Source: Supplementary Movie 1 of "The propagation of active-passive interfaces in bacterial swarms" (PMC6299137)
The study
The authors grow swarming colonies of the rod-shaped bacterium Serratia marcescens (strain ATCC 274) on soft agar (0.6 w% Bacto Agar) at 34 °C. They use intense light from a mercury lamp to immobilise the cells in chosen regions of the swarm, then film the boundary between motile and immotile cells.

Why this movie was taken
It is the baseline view of the swarm in its initial state, before any light exposure. It is a zoomed-in single panel at the colony edge, filmed 12–16 h after inoculation on an inverted microscope with a 20x, 0.45 NA objective. The image is greyscale; no fluorescent marker is described and no velocity vectors are overlaid. The paper gives cells about 1 µm wide and 5–7 µm long, densely packed, in a layer estimated to be roughly one cell thick. The movie plays at 0.4 times real speed; no clock is printed and the exact frame interval is not given (the camera ran at 60 or 125 frames per second). Scale bar 20 µm.

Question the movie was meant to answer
How do the cells in an unexposed swarm move, individually and relative to their neighbours, and over what distances and times?

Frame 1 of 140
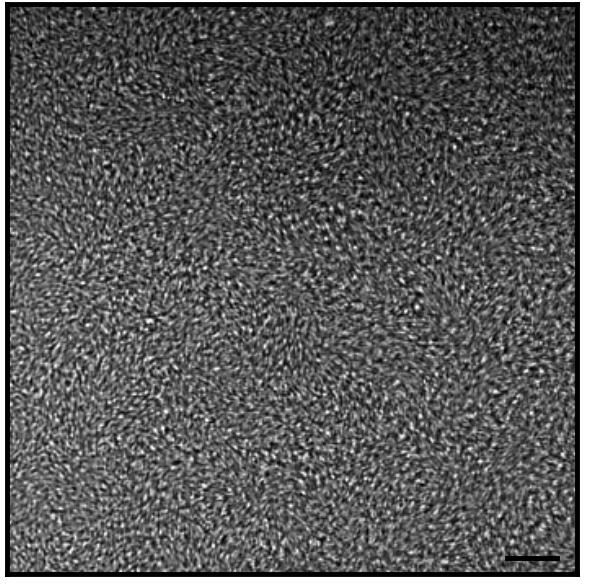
A swarm of Serratia marcescens is a crowd of self-propelled rods sharing a thin liquid film on soft agar. From other work, swarm cells are driven by many flagella, which bundle behind the body and push it forward, while secreted surfactant and water drawn from the agar keep the film wet enough for the flagella to turn. At this density no cell swims alone: rods that collide tend to line up, and each one drags fluid that carries its neighbours. Those two couplings are thought to turn individual swimming into short-lived jets and whirls. The movie asks how far and for how long such coordination reaches in a swarm that has not yet been exposed to light.

Here the cells fill the whole field, roughly 200 µm across, with no open gaps and no colony front in view. The short streaks, whose contrast comes from the unlabelled cells themselves, share a direction with close neighbours over patches of perhaps 10–30 µm, then turn gradually into differently oriented patches. No single direction dominates the field, so order is local rather than colony-wide. A still shows alignment but not velocity, so whether these patches also move together, and how quickly they dissolve, must come from later frames.

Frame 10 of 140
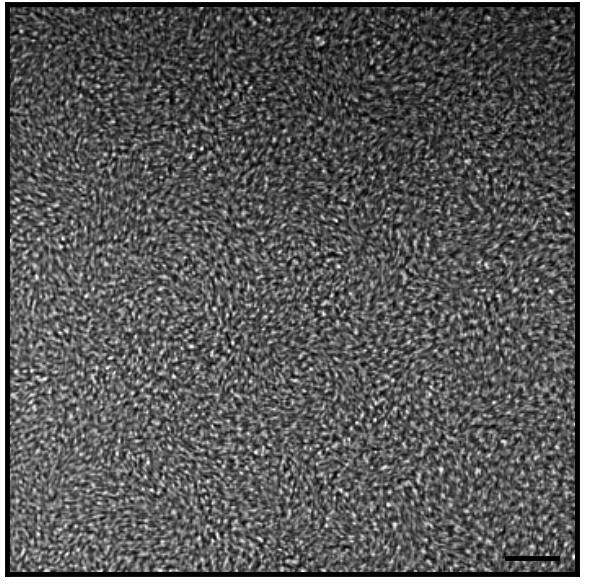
The swarm cells are moving through one another's paths while the layer stays fully packed, so they keep remaking local order without opening gaps. One brighter body near the top of the field, perhaps a cell cluster or a cell out of the plane, serves as a tracer: it glides steadily about 7 µm, roughly one cell length, away from the top edge. If the frames are about 1/60 s apart, as the playback rate suggests, that is some 50 µm/s. The cells just around it move the same way at nearly the same pace, so the body is probably a passenger in its neighbours' flow and not swimming through them.

Over the same interval the mosaic of aligned patches is rearranged: the steeply oriented group near the centre is no longer recognisable, and aligned groups lie elsewhere. Probably neighbours rotate, slide past each other and exchange partners, so order stays short-ranged while its layout changes. Individual cells cannot be followed securely between these frames, but small groups of them can: they typically move about 0.8 µm per frame (near 50 µm/s on that timing), in directions that cancel across the field.

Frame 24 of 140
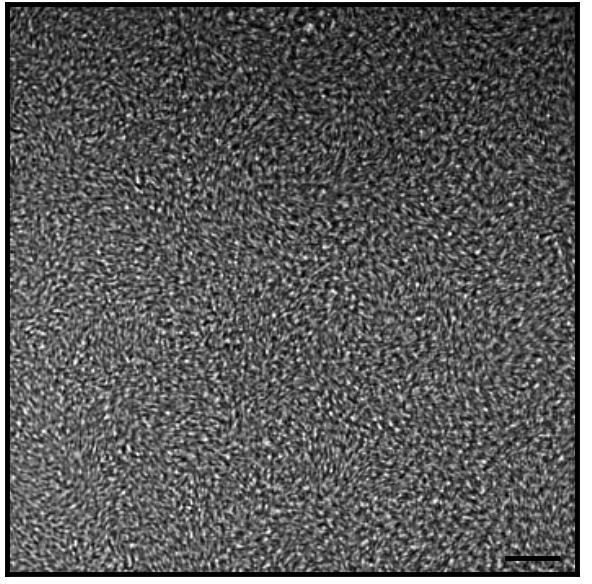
The swarm's flow keeps changing direction at the scale of single cells, so a passenger in it does not travel straight for long. The bright body near the top edge first continues away from that edge, swings sideways around frame 15, then heads back toward it and finally starts to curve the other way sideways. It covers roughly 13 µm of path but ends only about 6 µm from where it began, so the earlier steady glide was one leg of a curved path. The cells around it turn with it, though somewhat more slowly. That fits a body carried round a small eddy and makes self-steering unlikely.

About 40 µm farther from the edge, packed cells circulate clockwise throughout this interval in a whirl some 40-50 µm across, fastest (about 1.3 µm per frame, near 80 µm/s if frames are 1/60 s apart) some 10 µm from its centre. Meanwhile the aligned patches are replaced within a few frames, and the layer stays packed. Local alignment therefore probably lasts less than about 0.1-0.2 s on that assumed timing, while the whirl persists longer than that.

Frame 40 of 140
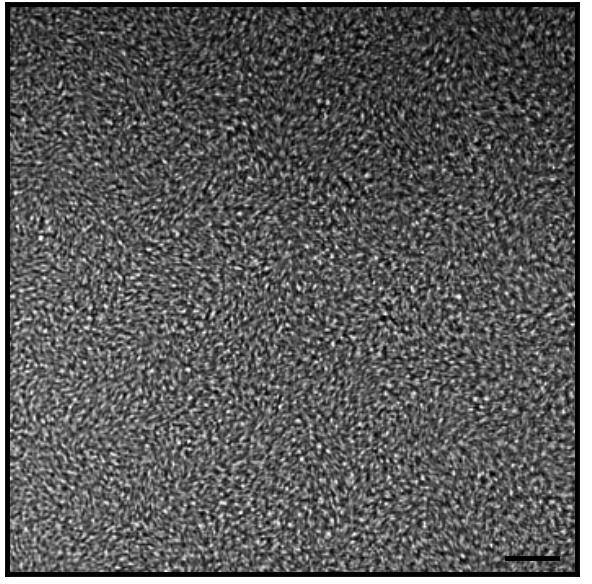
The swarm can also carry a body along a fairly straight course, so the sharp reversal before frame 24 was not a fixed orbit. The bright body finishes its sideways swing by about frame 27, then moves away from the top edge again, ending roughly 12 µm from its start after about 14 µm of path. It slows to perhaps 0.5 µm per frame around frames 32-37, then regains about 1 µm per frame. The cells around it keep flowing at about 0.8 µm per frame during that slow stretch, so the stream did not stop. More likely the body briefly lagged, through drag on the agar or collisions.

The clockwise whirl farther in drifts sideways but is still turning at about frame 36. In the lower right, where a steep group gives way to shallowly tilted cells by about frame 35, a second clockwise whirl becomes clear from about frame 30. The rods bend into arcs around it near frame 36. Cell orientation therefore partly follows the flow that carries the cells, although each arrangement fades within a few frames while the rotation continues.

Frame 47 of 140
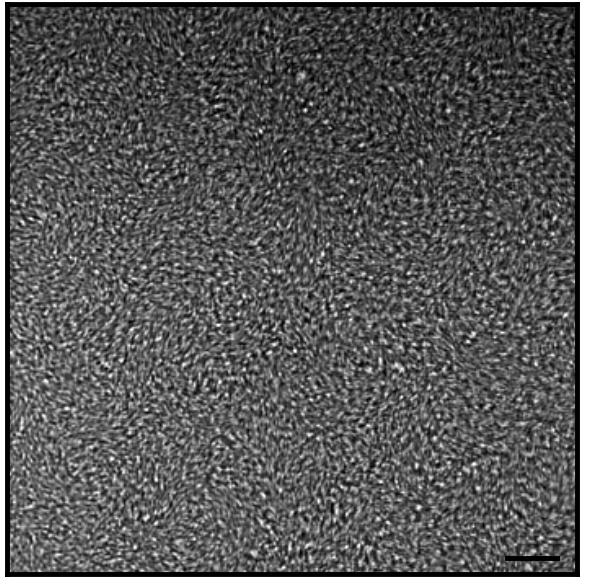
The swarm now carries the bright body faster and bends its course smoothly, without stopping it. It starts out heading mostly away from the top edge, then turns progressively sideways toward the left, covering about 9 µm in seven frames with almost no backtracking. That averages 1.3 µm per frame, or roughly 80 µm/s if frames are 1/60 s apart, fastest early and nearer 1 µm per frame by the end. The cells around it take the same bend at about 0.9 µm per frame, so the body is probably riding the fast core of a curving stream.

Beyond the body, toward the middle of the field, cells that were shallowly tilted at frame 40 form a steep group, recognisable through frames 45-47. Alignment can therefore hold for a few frames, consistent with the earlier 0.1-0.2 s limit. The layer stays packed, so these cells probably reorient by sliding and rotating together.

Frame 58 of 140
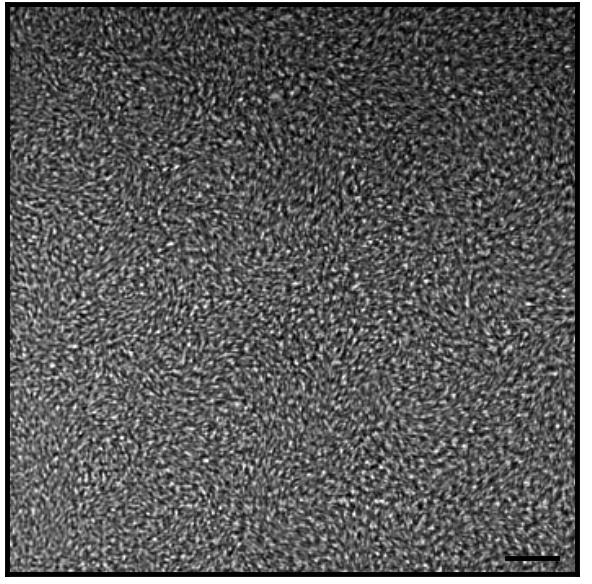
The swarm keeps carrying the bright body on a nearly straight diagonal. The body moves about 12 µm, away from the top edge and toward the left, along a path of roughly 12 µm. Its heading wavers between these directions without reversing, and it averages about 1.1 µm per frame, near 65 µm/s if frames are 1/60 s apart. Its neighbours flow the same way at about 0.7 µm per frame, so it is probably riding a meandering jet about two cell lengths or more long.

In the lower right, packed cells circulate clockwise throughout this interval, so the curved arcs of rods around frames 51 and 56 belong to a true whirl. Cells about 10 µm from its centre move around it at roughly 1-1.3 µm per frame, and the centre drifts some 15 µm sideways. The arcs come and go within a few frames although the rotation does not: individual rods are probably knocked out of line, or slide between neighbours, while the group keeps turning. At this pace one full turn at that radius would take nearly 50 frames.

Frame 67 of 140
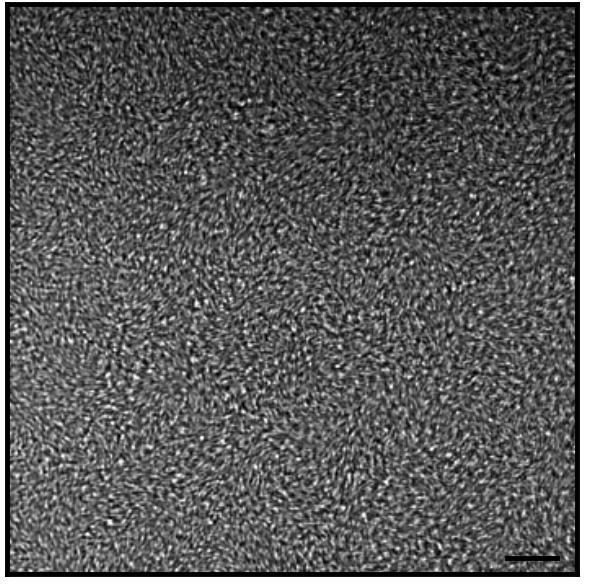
The swarm keeps driving the bright body away from the top edge, but its leftward drift nearly stops, so the meandering flow has probably turned again. Between frames 58 and 65 the body travels about 10 µm, averaging 1.5 µm per frame, or about 90 µm/s if frames are 1/60 s apart, and its neighbours stream the same way at about 1.2 µm per frame. It looks dimmer and wider here, probably because it tilts or leaves focus, and it moves only about 2-3 µm more by frame 67. A brighter cluster about 12 µm away, toward the left and slightly farther from the top edge, is a different group of cells.

In the lower right, rods form nested arcs some 30 µm across around frames 60-61, centred on the clockwise whirl, whose cells now circulate at up to about 1.4 µm per frame. The arcs are no longer clear by frame 63, and the whirl itself weakens over the next two or three frames. It has turned clearly for at least 15 frames since about frame 48, roughly 0.25 s on that timing, and so fades before its cells complete one circuit.

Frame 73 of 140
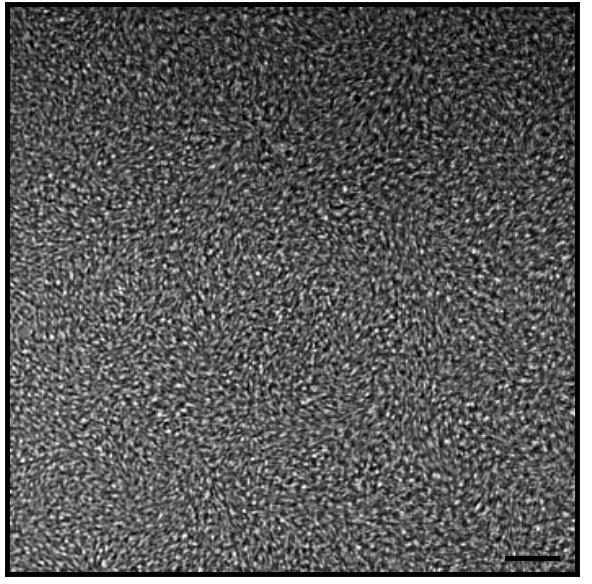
The swarm's cells draw into a longer aligned column than the earlier patches, so local order can briefly reach farther than the 10-30 µm I first gave. Right of centre, a steep group becomes recognisable by about frame 70 and persists, with changing edges, to frame 73, where it spans perhaps 60-80 µm. The flow is pulling this column lengthwise: cells in its upper part move toward the top edge at up to about 1.5 µm per frame, while those in its lower part move the opposite way at up to about 2. This stretch is already present at frame 68, before the rods line up, so the flow probably turns them into the column, although aligned pushers would in turn strengthen such a stretch. A fast stream from the left, near 2 µm per frame, runs into its lower part.

Farther up, the bright body left of centre moves about 8 µm, away from the top edge and toward the right. It speeds up to about 2 µm per frame at the end (near 120 µm/s if frames are 1/60 s apart), some twice the pace of its immediate neighbours. It may sit in a narrow jet, or add some motion of its own. The layer remains packed.

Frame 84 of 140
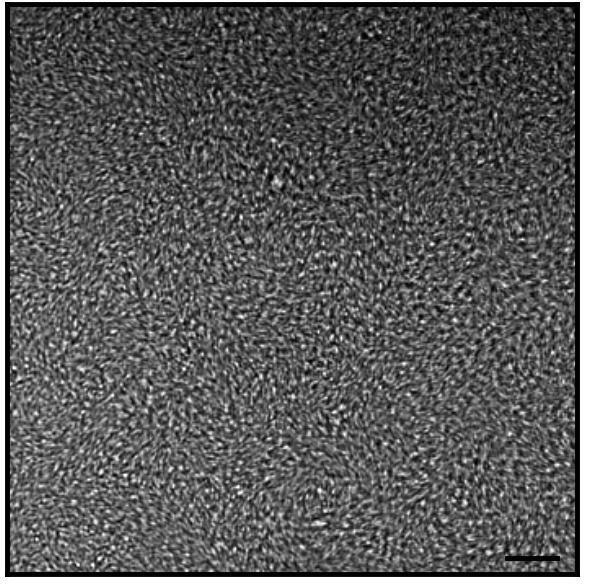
The swarm's long aligned column breaks up within a few frames, so its greater reach did not bring a much longer life. Right of centre, the steep rods are still recognisable at frame 75. By frame 77 they give way to fanned and curved groups, and by frames 82-84 many cells there lie at a shallow tilt. The lengthwise stretch that held the column weakens after frame 75, and by frame 80 its upper and lower cells move slowly toward each other, while streams from both sides meet across it. Counted from frame 70, the column lasts roughly 5-7 frames, about 0.1 s if frames are 1/60 s apart, and it probably fails because the flow that aligned it turns.

The bright body moves about 12 µm away from the top edge, drifting slightly left after frame 77. It runs at about 1.6 µm per frame until frame 80, then slows to about 0.5 while the cells around it still flow at 0.8. The stream has weakened a little, but the body also lags behind it, probably held back by drag or collisions. A second, smaller bright body enters at the right edge, lower down, by frame 75. The layer stays packed.

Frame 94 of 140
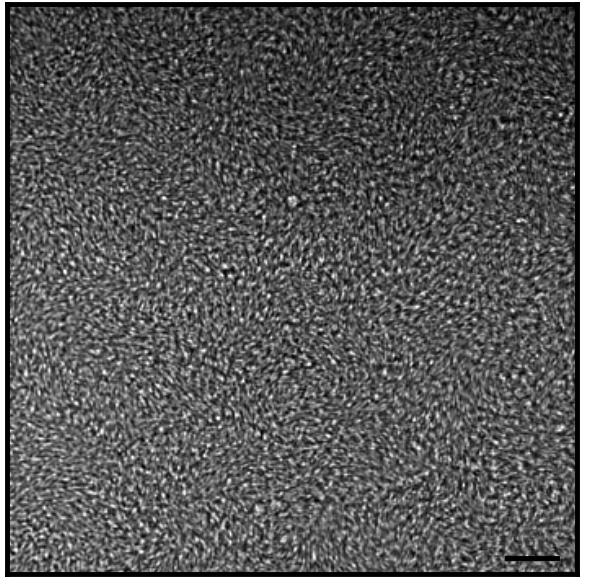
The bright body catches up with the swarm's flow after lagging behind it. It barely moves until frame 86, then resumes at about 1 µm per frame (near 60 µm/s if frames are 1/60 s apart), still away from the top edge, and from about frame 91 it also bends to the right. It ends roughly 9 µm from its position at frame 84. The cells around it never stop or reverse, flowing at 0.6-0.7 µm per frame throughout and turning right as it does, so the stall was probably a local hindrance to the body and not a halt in the stream.

In the lower right, packed cells circulate clockwise for the whole interval in a compact whirl, at about 1-1.3 µm per frame some 10 µm from its centre. Groups of rods there change tilt every few frames while the rotation persists. Near its rim, the second bright body drifts about 7 µm away from the top edge between frames 86 and 94. By frame 94, rods below the centre of the field lie in nested arcs, where a weaker anticlockwise circulation has been running since about frame 86.

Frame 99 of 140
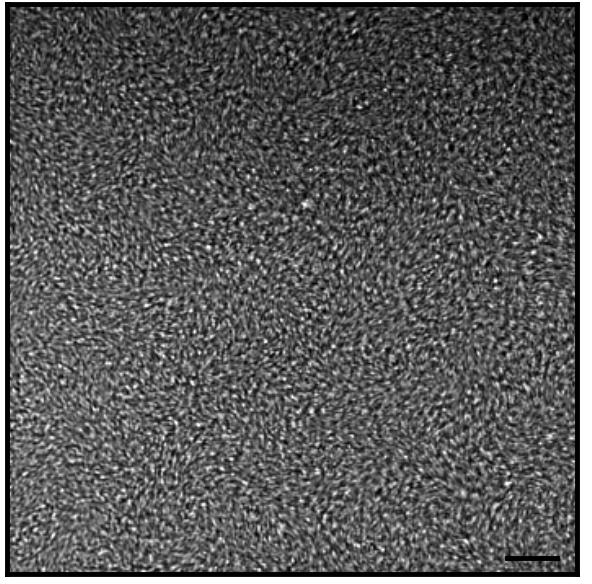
The swarm now carries the bright body almost straight sideways to the right, so the bend that began near frame 91 has become a full change of course. The body covers about 5 µm in five frames without pausing. That is close to 1 µm per frame, or about 60 µm/s if frames are 1/60 s apart, and the cells around it move in the same direction at the same pace. The body is therefore a passenger in a meandering stream here, neither blocked by its neighbours nor outrunning them.

Below the centre, cells keep part of the nested-arc arrangement at frame 95, but it is hard to recognise by frame 97, even though the anticlockwise circulation there becomes more regular. In the lower right, the clockwise whirl slows from about 1.3 to 0.8 µm per frame. Beside it, rods form a ring-like group roughly 20-25 µm across at frame 98, which is no longer clear at frame 99, so the ring may be only a passing alignment between streams. The layer stays packed.

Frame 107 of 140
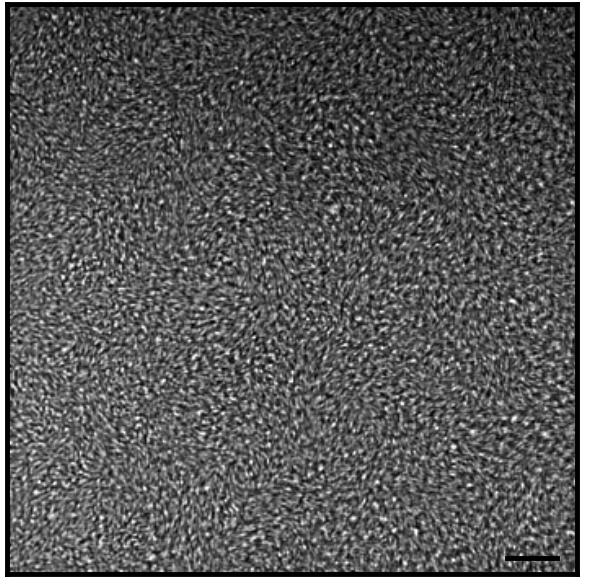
The swarm keeps carrying the bright body along its new sideways course, so the stream that turned it has held its direction for about two cell lengths. The body goes about 10 µm to the right in eight frames without stopping, averaging 1.2-1.3 µm per frame, or roughly 75 µm/s if frames are 1/60 s apart. After about frame 104 it bends slightly away from the top edge again. Together with the leg before frame 99, this makes some 15 µm of steady rightward travel over about 0.2 s. The cells around it stream the same way at nearly the same pace, so this is a meandering jet wider than one cell.

Alongside this track, the packed cells change arrangement repeatedly: beyond the body, rods lie in shallow curved arcs at frame 103, but these are no longer recognisable by frame 107, when a shallowly tilted group stands out near the right edge. Cells probably rotate and slide past one another faster than the larger stream changes course, as the earlier legs suggested.

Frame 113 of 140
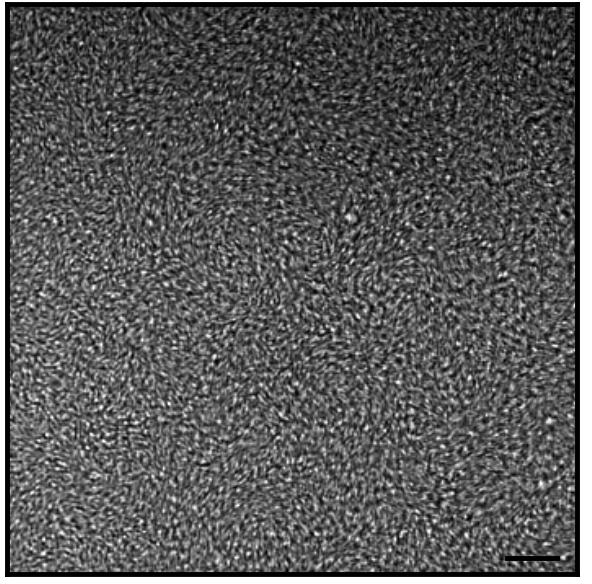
The swarm moves different passengers in different directions at the same moment, so its flow is not one drift of the whole layer. The familiar bright body continues to the right and slightly away from the top edge, covering about 7 µm in six frames at a steady 1.1 µm per frame (65-70 µm/s if frames are 1/60 s apart). Near the right edge, roughly 100 µm from it, the second bright body hardly moves between frames 108 and 110, then travels about 4 µm toward the top edge by frame 113. The first body's neighbours move with it, so the two probably ride separate streams, which limits how far one coordinated stream reaches here.

Shallowly tilted rods in the lower right stay recognisable for a few frames around 108-112, with shifting edges, and by frame 113 steeper rods border them. Beyond the first body, rods now lie in nested arcs about 30 µm from it, and the cells there do circulate: they turn anticlockwise at about 1 µm per frame throughout the interval, so the arcs briefly trace a whirl that was already running.

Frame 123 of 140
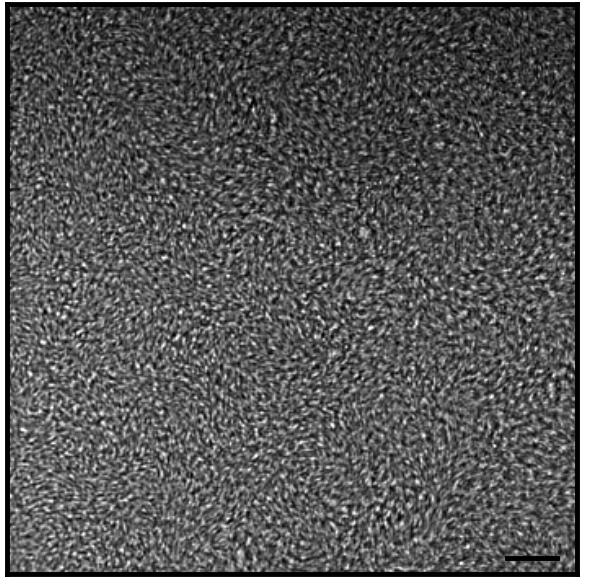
The swarm's stream around the bright body weakens and turns without stopping, so the sideways run to the right ends in another gradual bend. The body moves only about 0.6 µm per frame until frame 116, then some 0.8 µm per frame on a diagonal, still to the right but now equally away from the top edge. It covers about 8 µm in ten frames, or roughly 50 µm/s if frames are 1/60 s apart, slower than on the previous two legs. The cells around it slow to about 0.7 µm per frame and turn as well, so the meandering jet itself is losing speed. Near the right edge the second bright body is carried the opposite way, some 8 µm toward the top edge between frames 113 and 118.

In the lower right, the packed rods curve into broad arcs around frame 116, and a steep group then stands out around frames 118-121. By frame 123 much of that area holds shallower rods, with steep ones mainly toward the bottom. Neighbours have probably reoriented together, keeping local alignment to a few frames while the body's course changes more slowly.

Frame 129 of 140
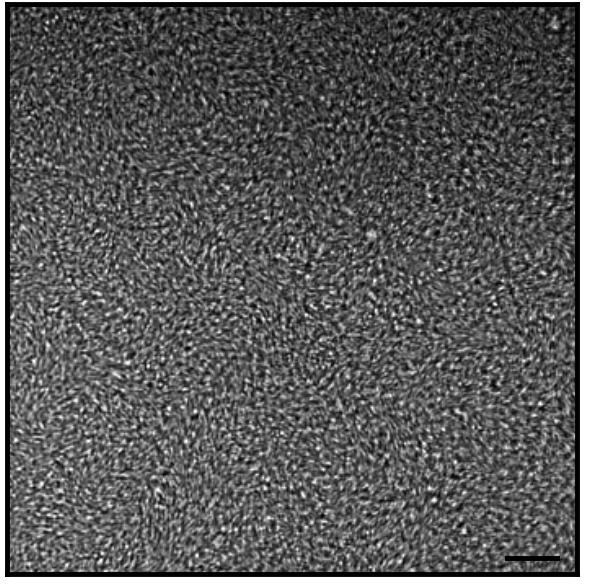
The swarm drives two passengers at very different speeds at the same moment, so strong and weak streams coexist about 100 µm apart. The familiar bright body almost stalls: it creeps only 2.5-3 µm to the right over six frames, about 0.4-0.5 µm per frame, or 25-30 µm/s if frames are 1/60 s apart. The cells around it are slow too, near 0.6 µm per frame, so it probably sits where streams nearly cancel. A third bright body enters at the upper right corner by frame 126 and runs left and away from the top edge, covering about 6-7 µm in three frames. At roughly 2 µm per frame, near 120-130 µm/s on that timing, it matches the first body's short rush around frames 71-75. In swarms of other species single cells typically move near 20 µm/s [PMC6419441], so a jet pushed by many cells is the likelier carrier, though propulsion of the cluster by its own cells could add to it.

In the lower right, steep rods remain recognisable beside shallower ones around frames 125-127, then lose clear edges by frame 129. These cells therefore keep reorienting while the nearby tracer barely travels.

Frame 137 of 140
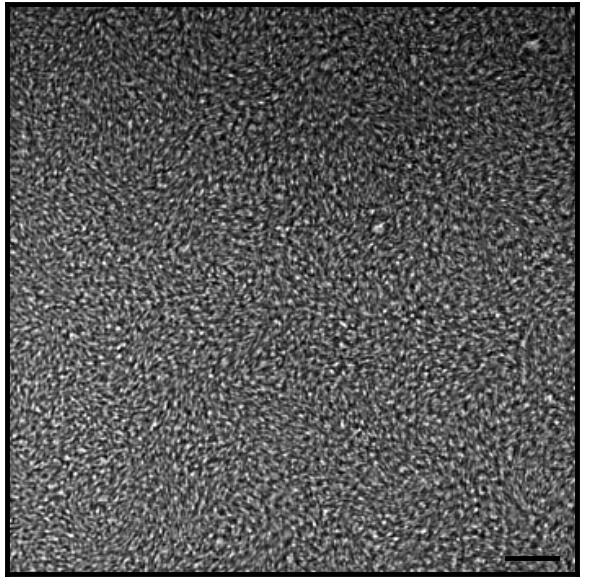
The swarm still carries its two passengers in different directions and at different speeds, so coordination here remains regional rather than colony-wide. The familiar bright body stays slow, covering about 3.5-4 µm in eight frames (near 0.45 µm per frame, or 25-30 µm/s if frames are 1/60 s apart). It now drifts toward the top edge and to the right, then mostly right after about frame 134. The cells around it are slower still, about 0.3 µm per frame, so it lies near a stagnation point between streams and is not stuck to the agar.

About 90-100 µm away, the third body keeps its course left and away from the top edge for about 10-11 µm, and its neighbours go with it. Its pace has fallen from roughly 2 to 1.3-1.4 µm per frame (80-85 µm/s on that timing), so its earlier rush was probably a brief burst within a longer-lived stream.

In the lower right, packed rods curve into arcs some 25-30 µm across around frames 134-136, where cells circulate clockwise at about 1-1.3 µm per frame. By frame 137 the arcs are less distinct although the whirl still turns, so alignment again fades sooner than rotation.

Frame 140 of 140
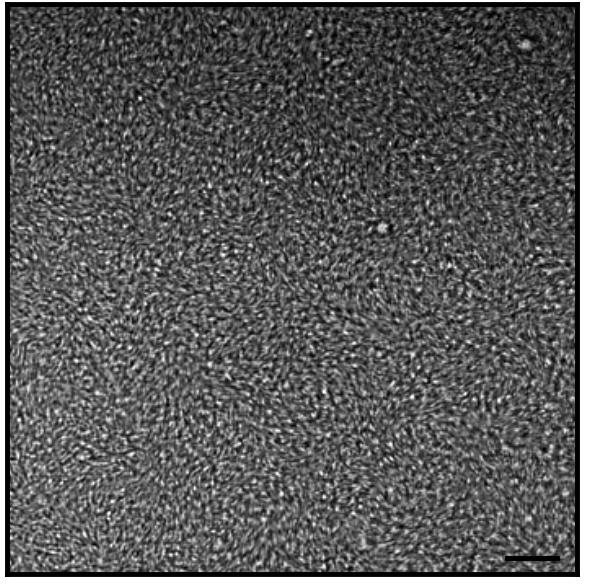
The swarm slows its third passenger and turns it, so even this fast stream was short-lived. This body now moves only about 3 µm in three frames, almost straight left. At about 1 µm per frame (near 60 µm/s if frames are 1/60 s apart), that is about half its pace around frames 126-129. The familiar body, about 85 µm away, still creeps right at roughly 0.4 µm per frame. The two have nearly opposite headings, which fits separate streams.

In the lower right, a steep group at frame 138 gives way to shallow, gently curved rows by frame 140, while the layer stays packed. Across the movie, neighbouring cells share both alignment and velocity only within about 20 µm. Alignment mostly decays within about 0.1 s on that timing, whereas velocity at a fixed place lasts about 0.15 s and the strongest whirls for 0.25 s or more. The unexposed swarm therefore combines rapid reorientation of neighbouring cells with somewhat longer-lived collective flow, and it shows no lasting immobile region.

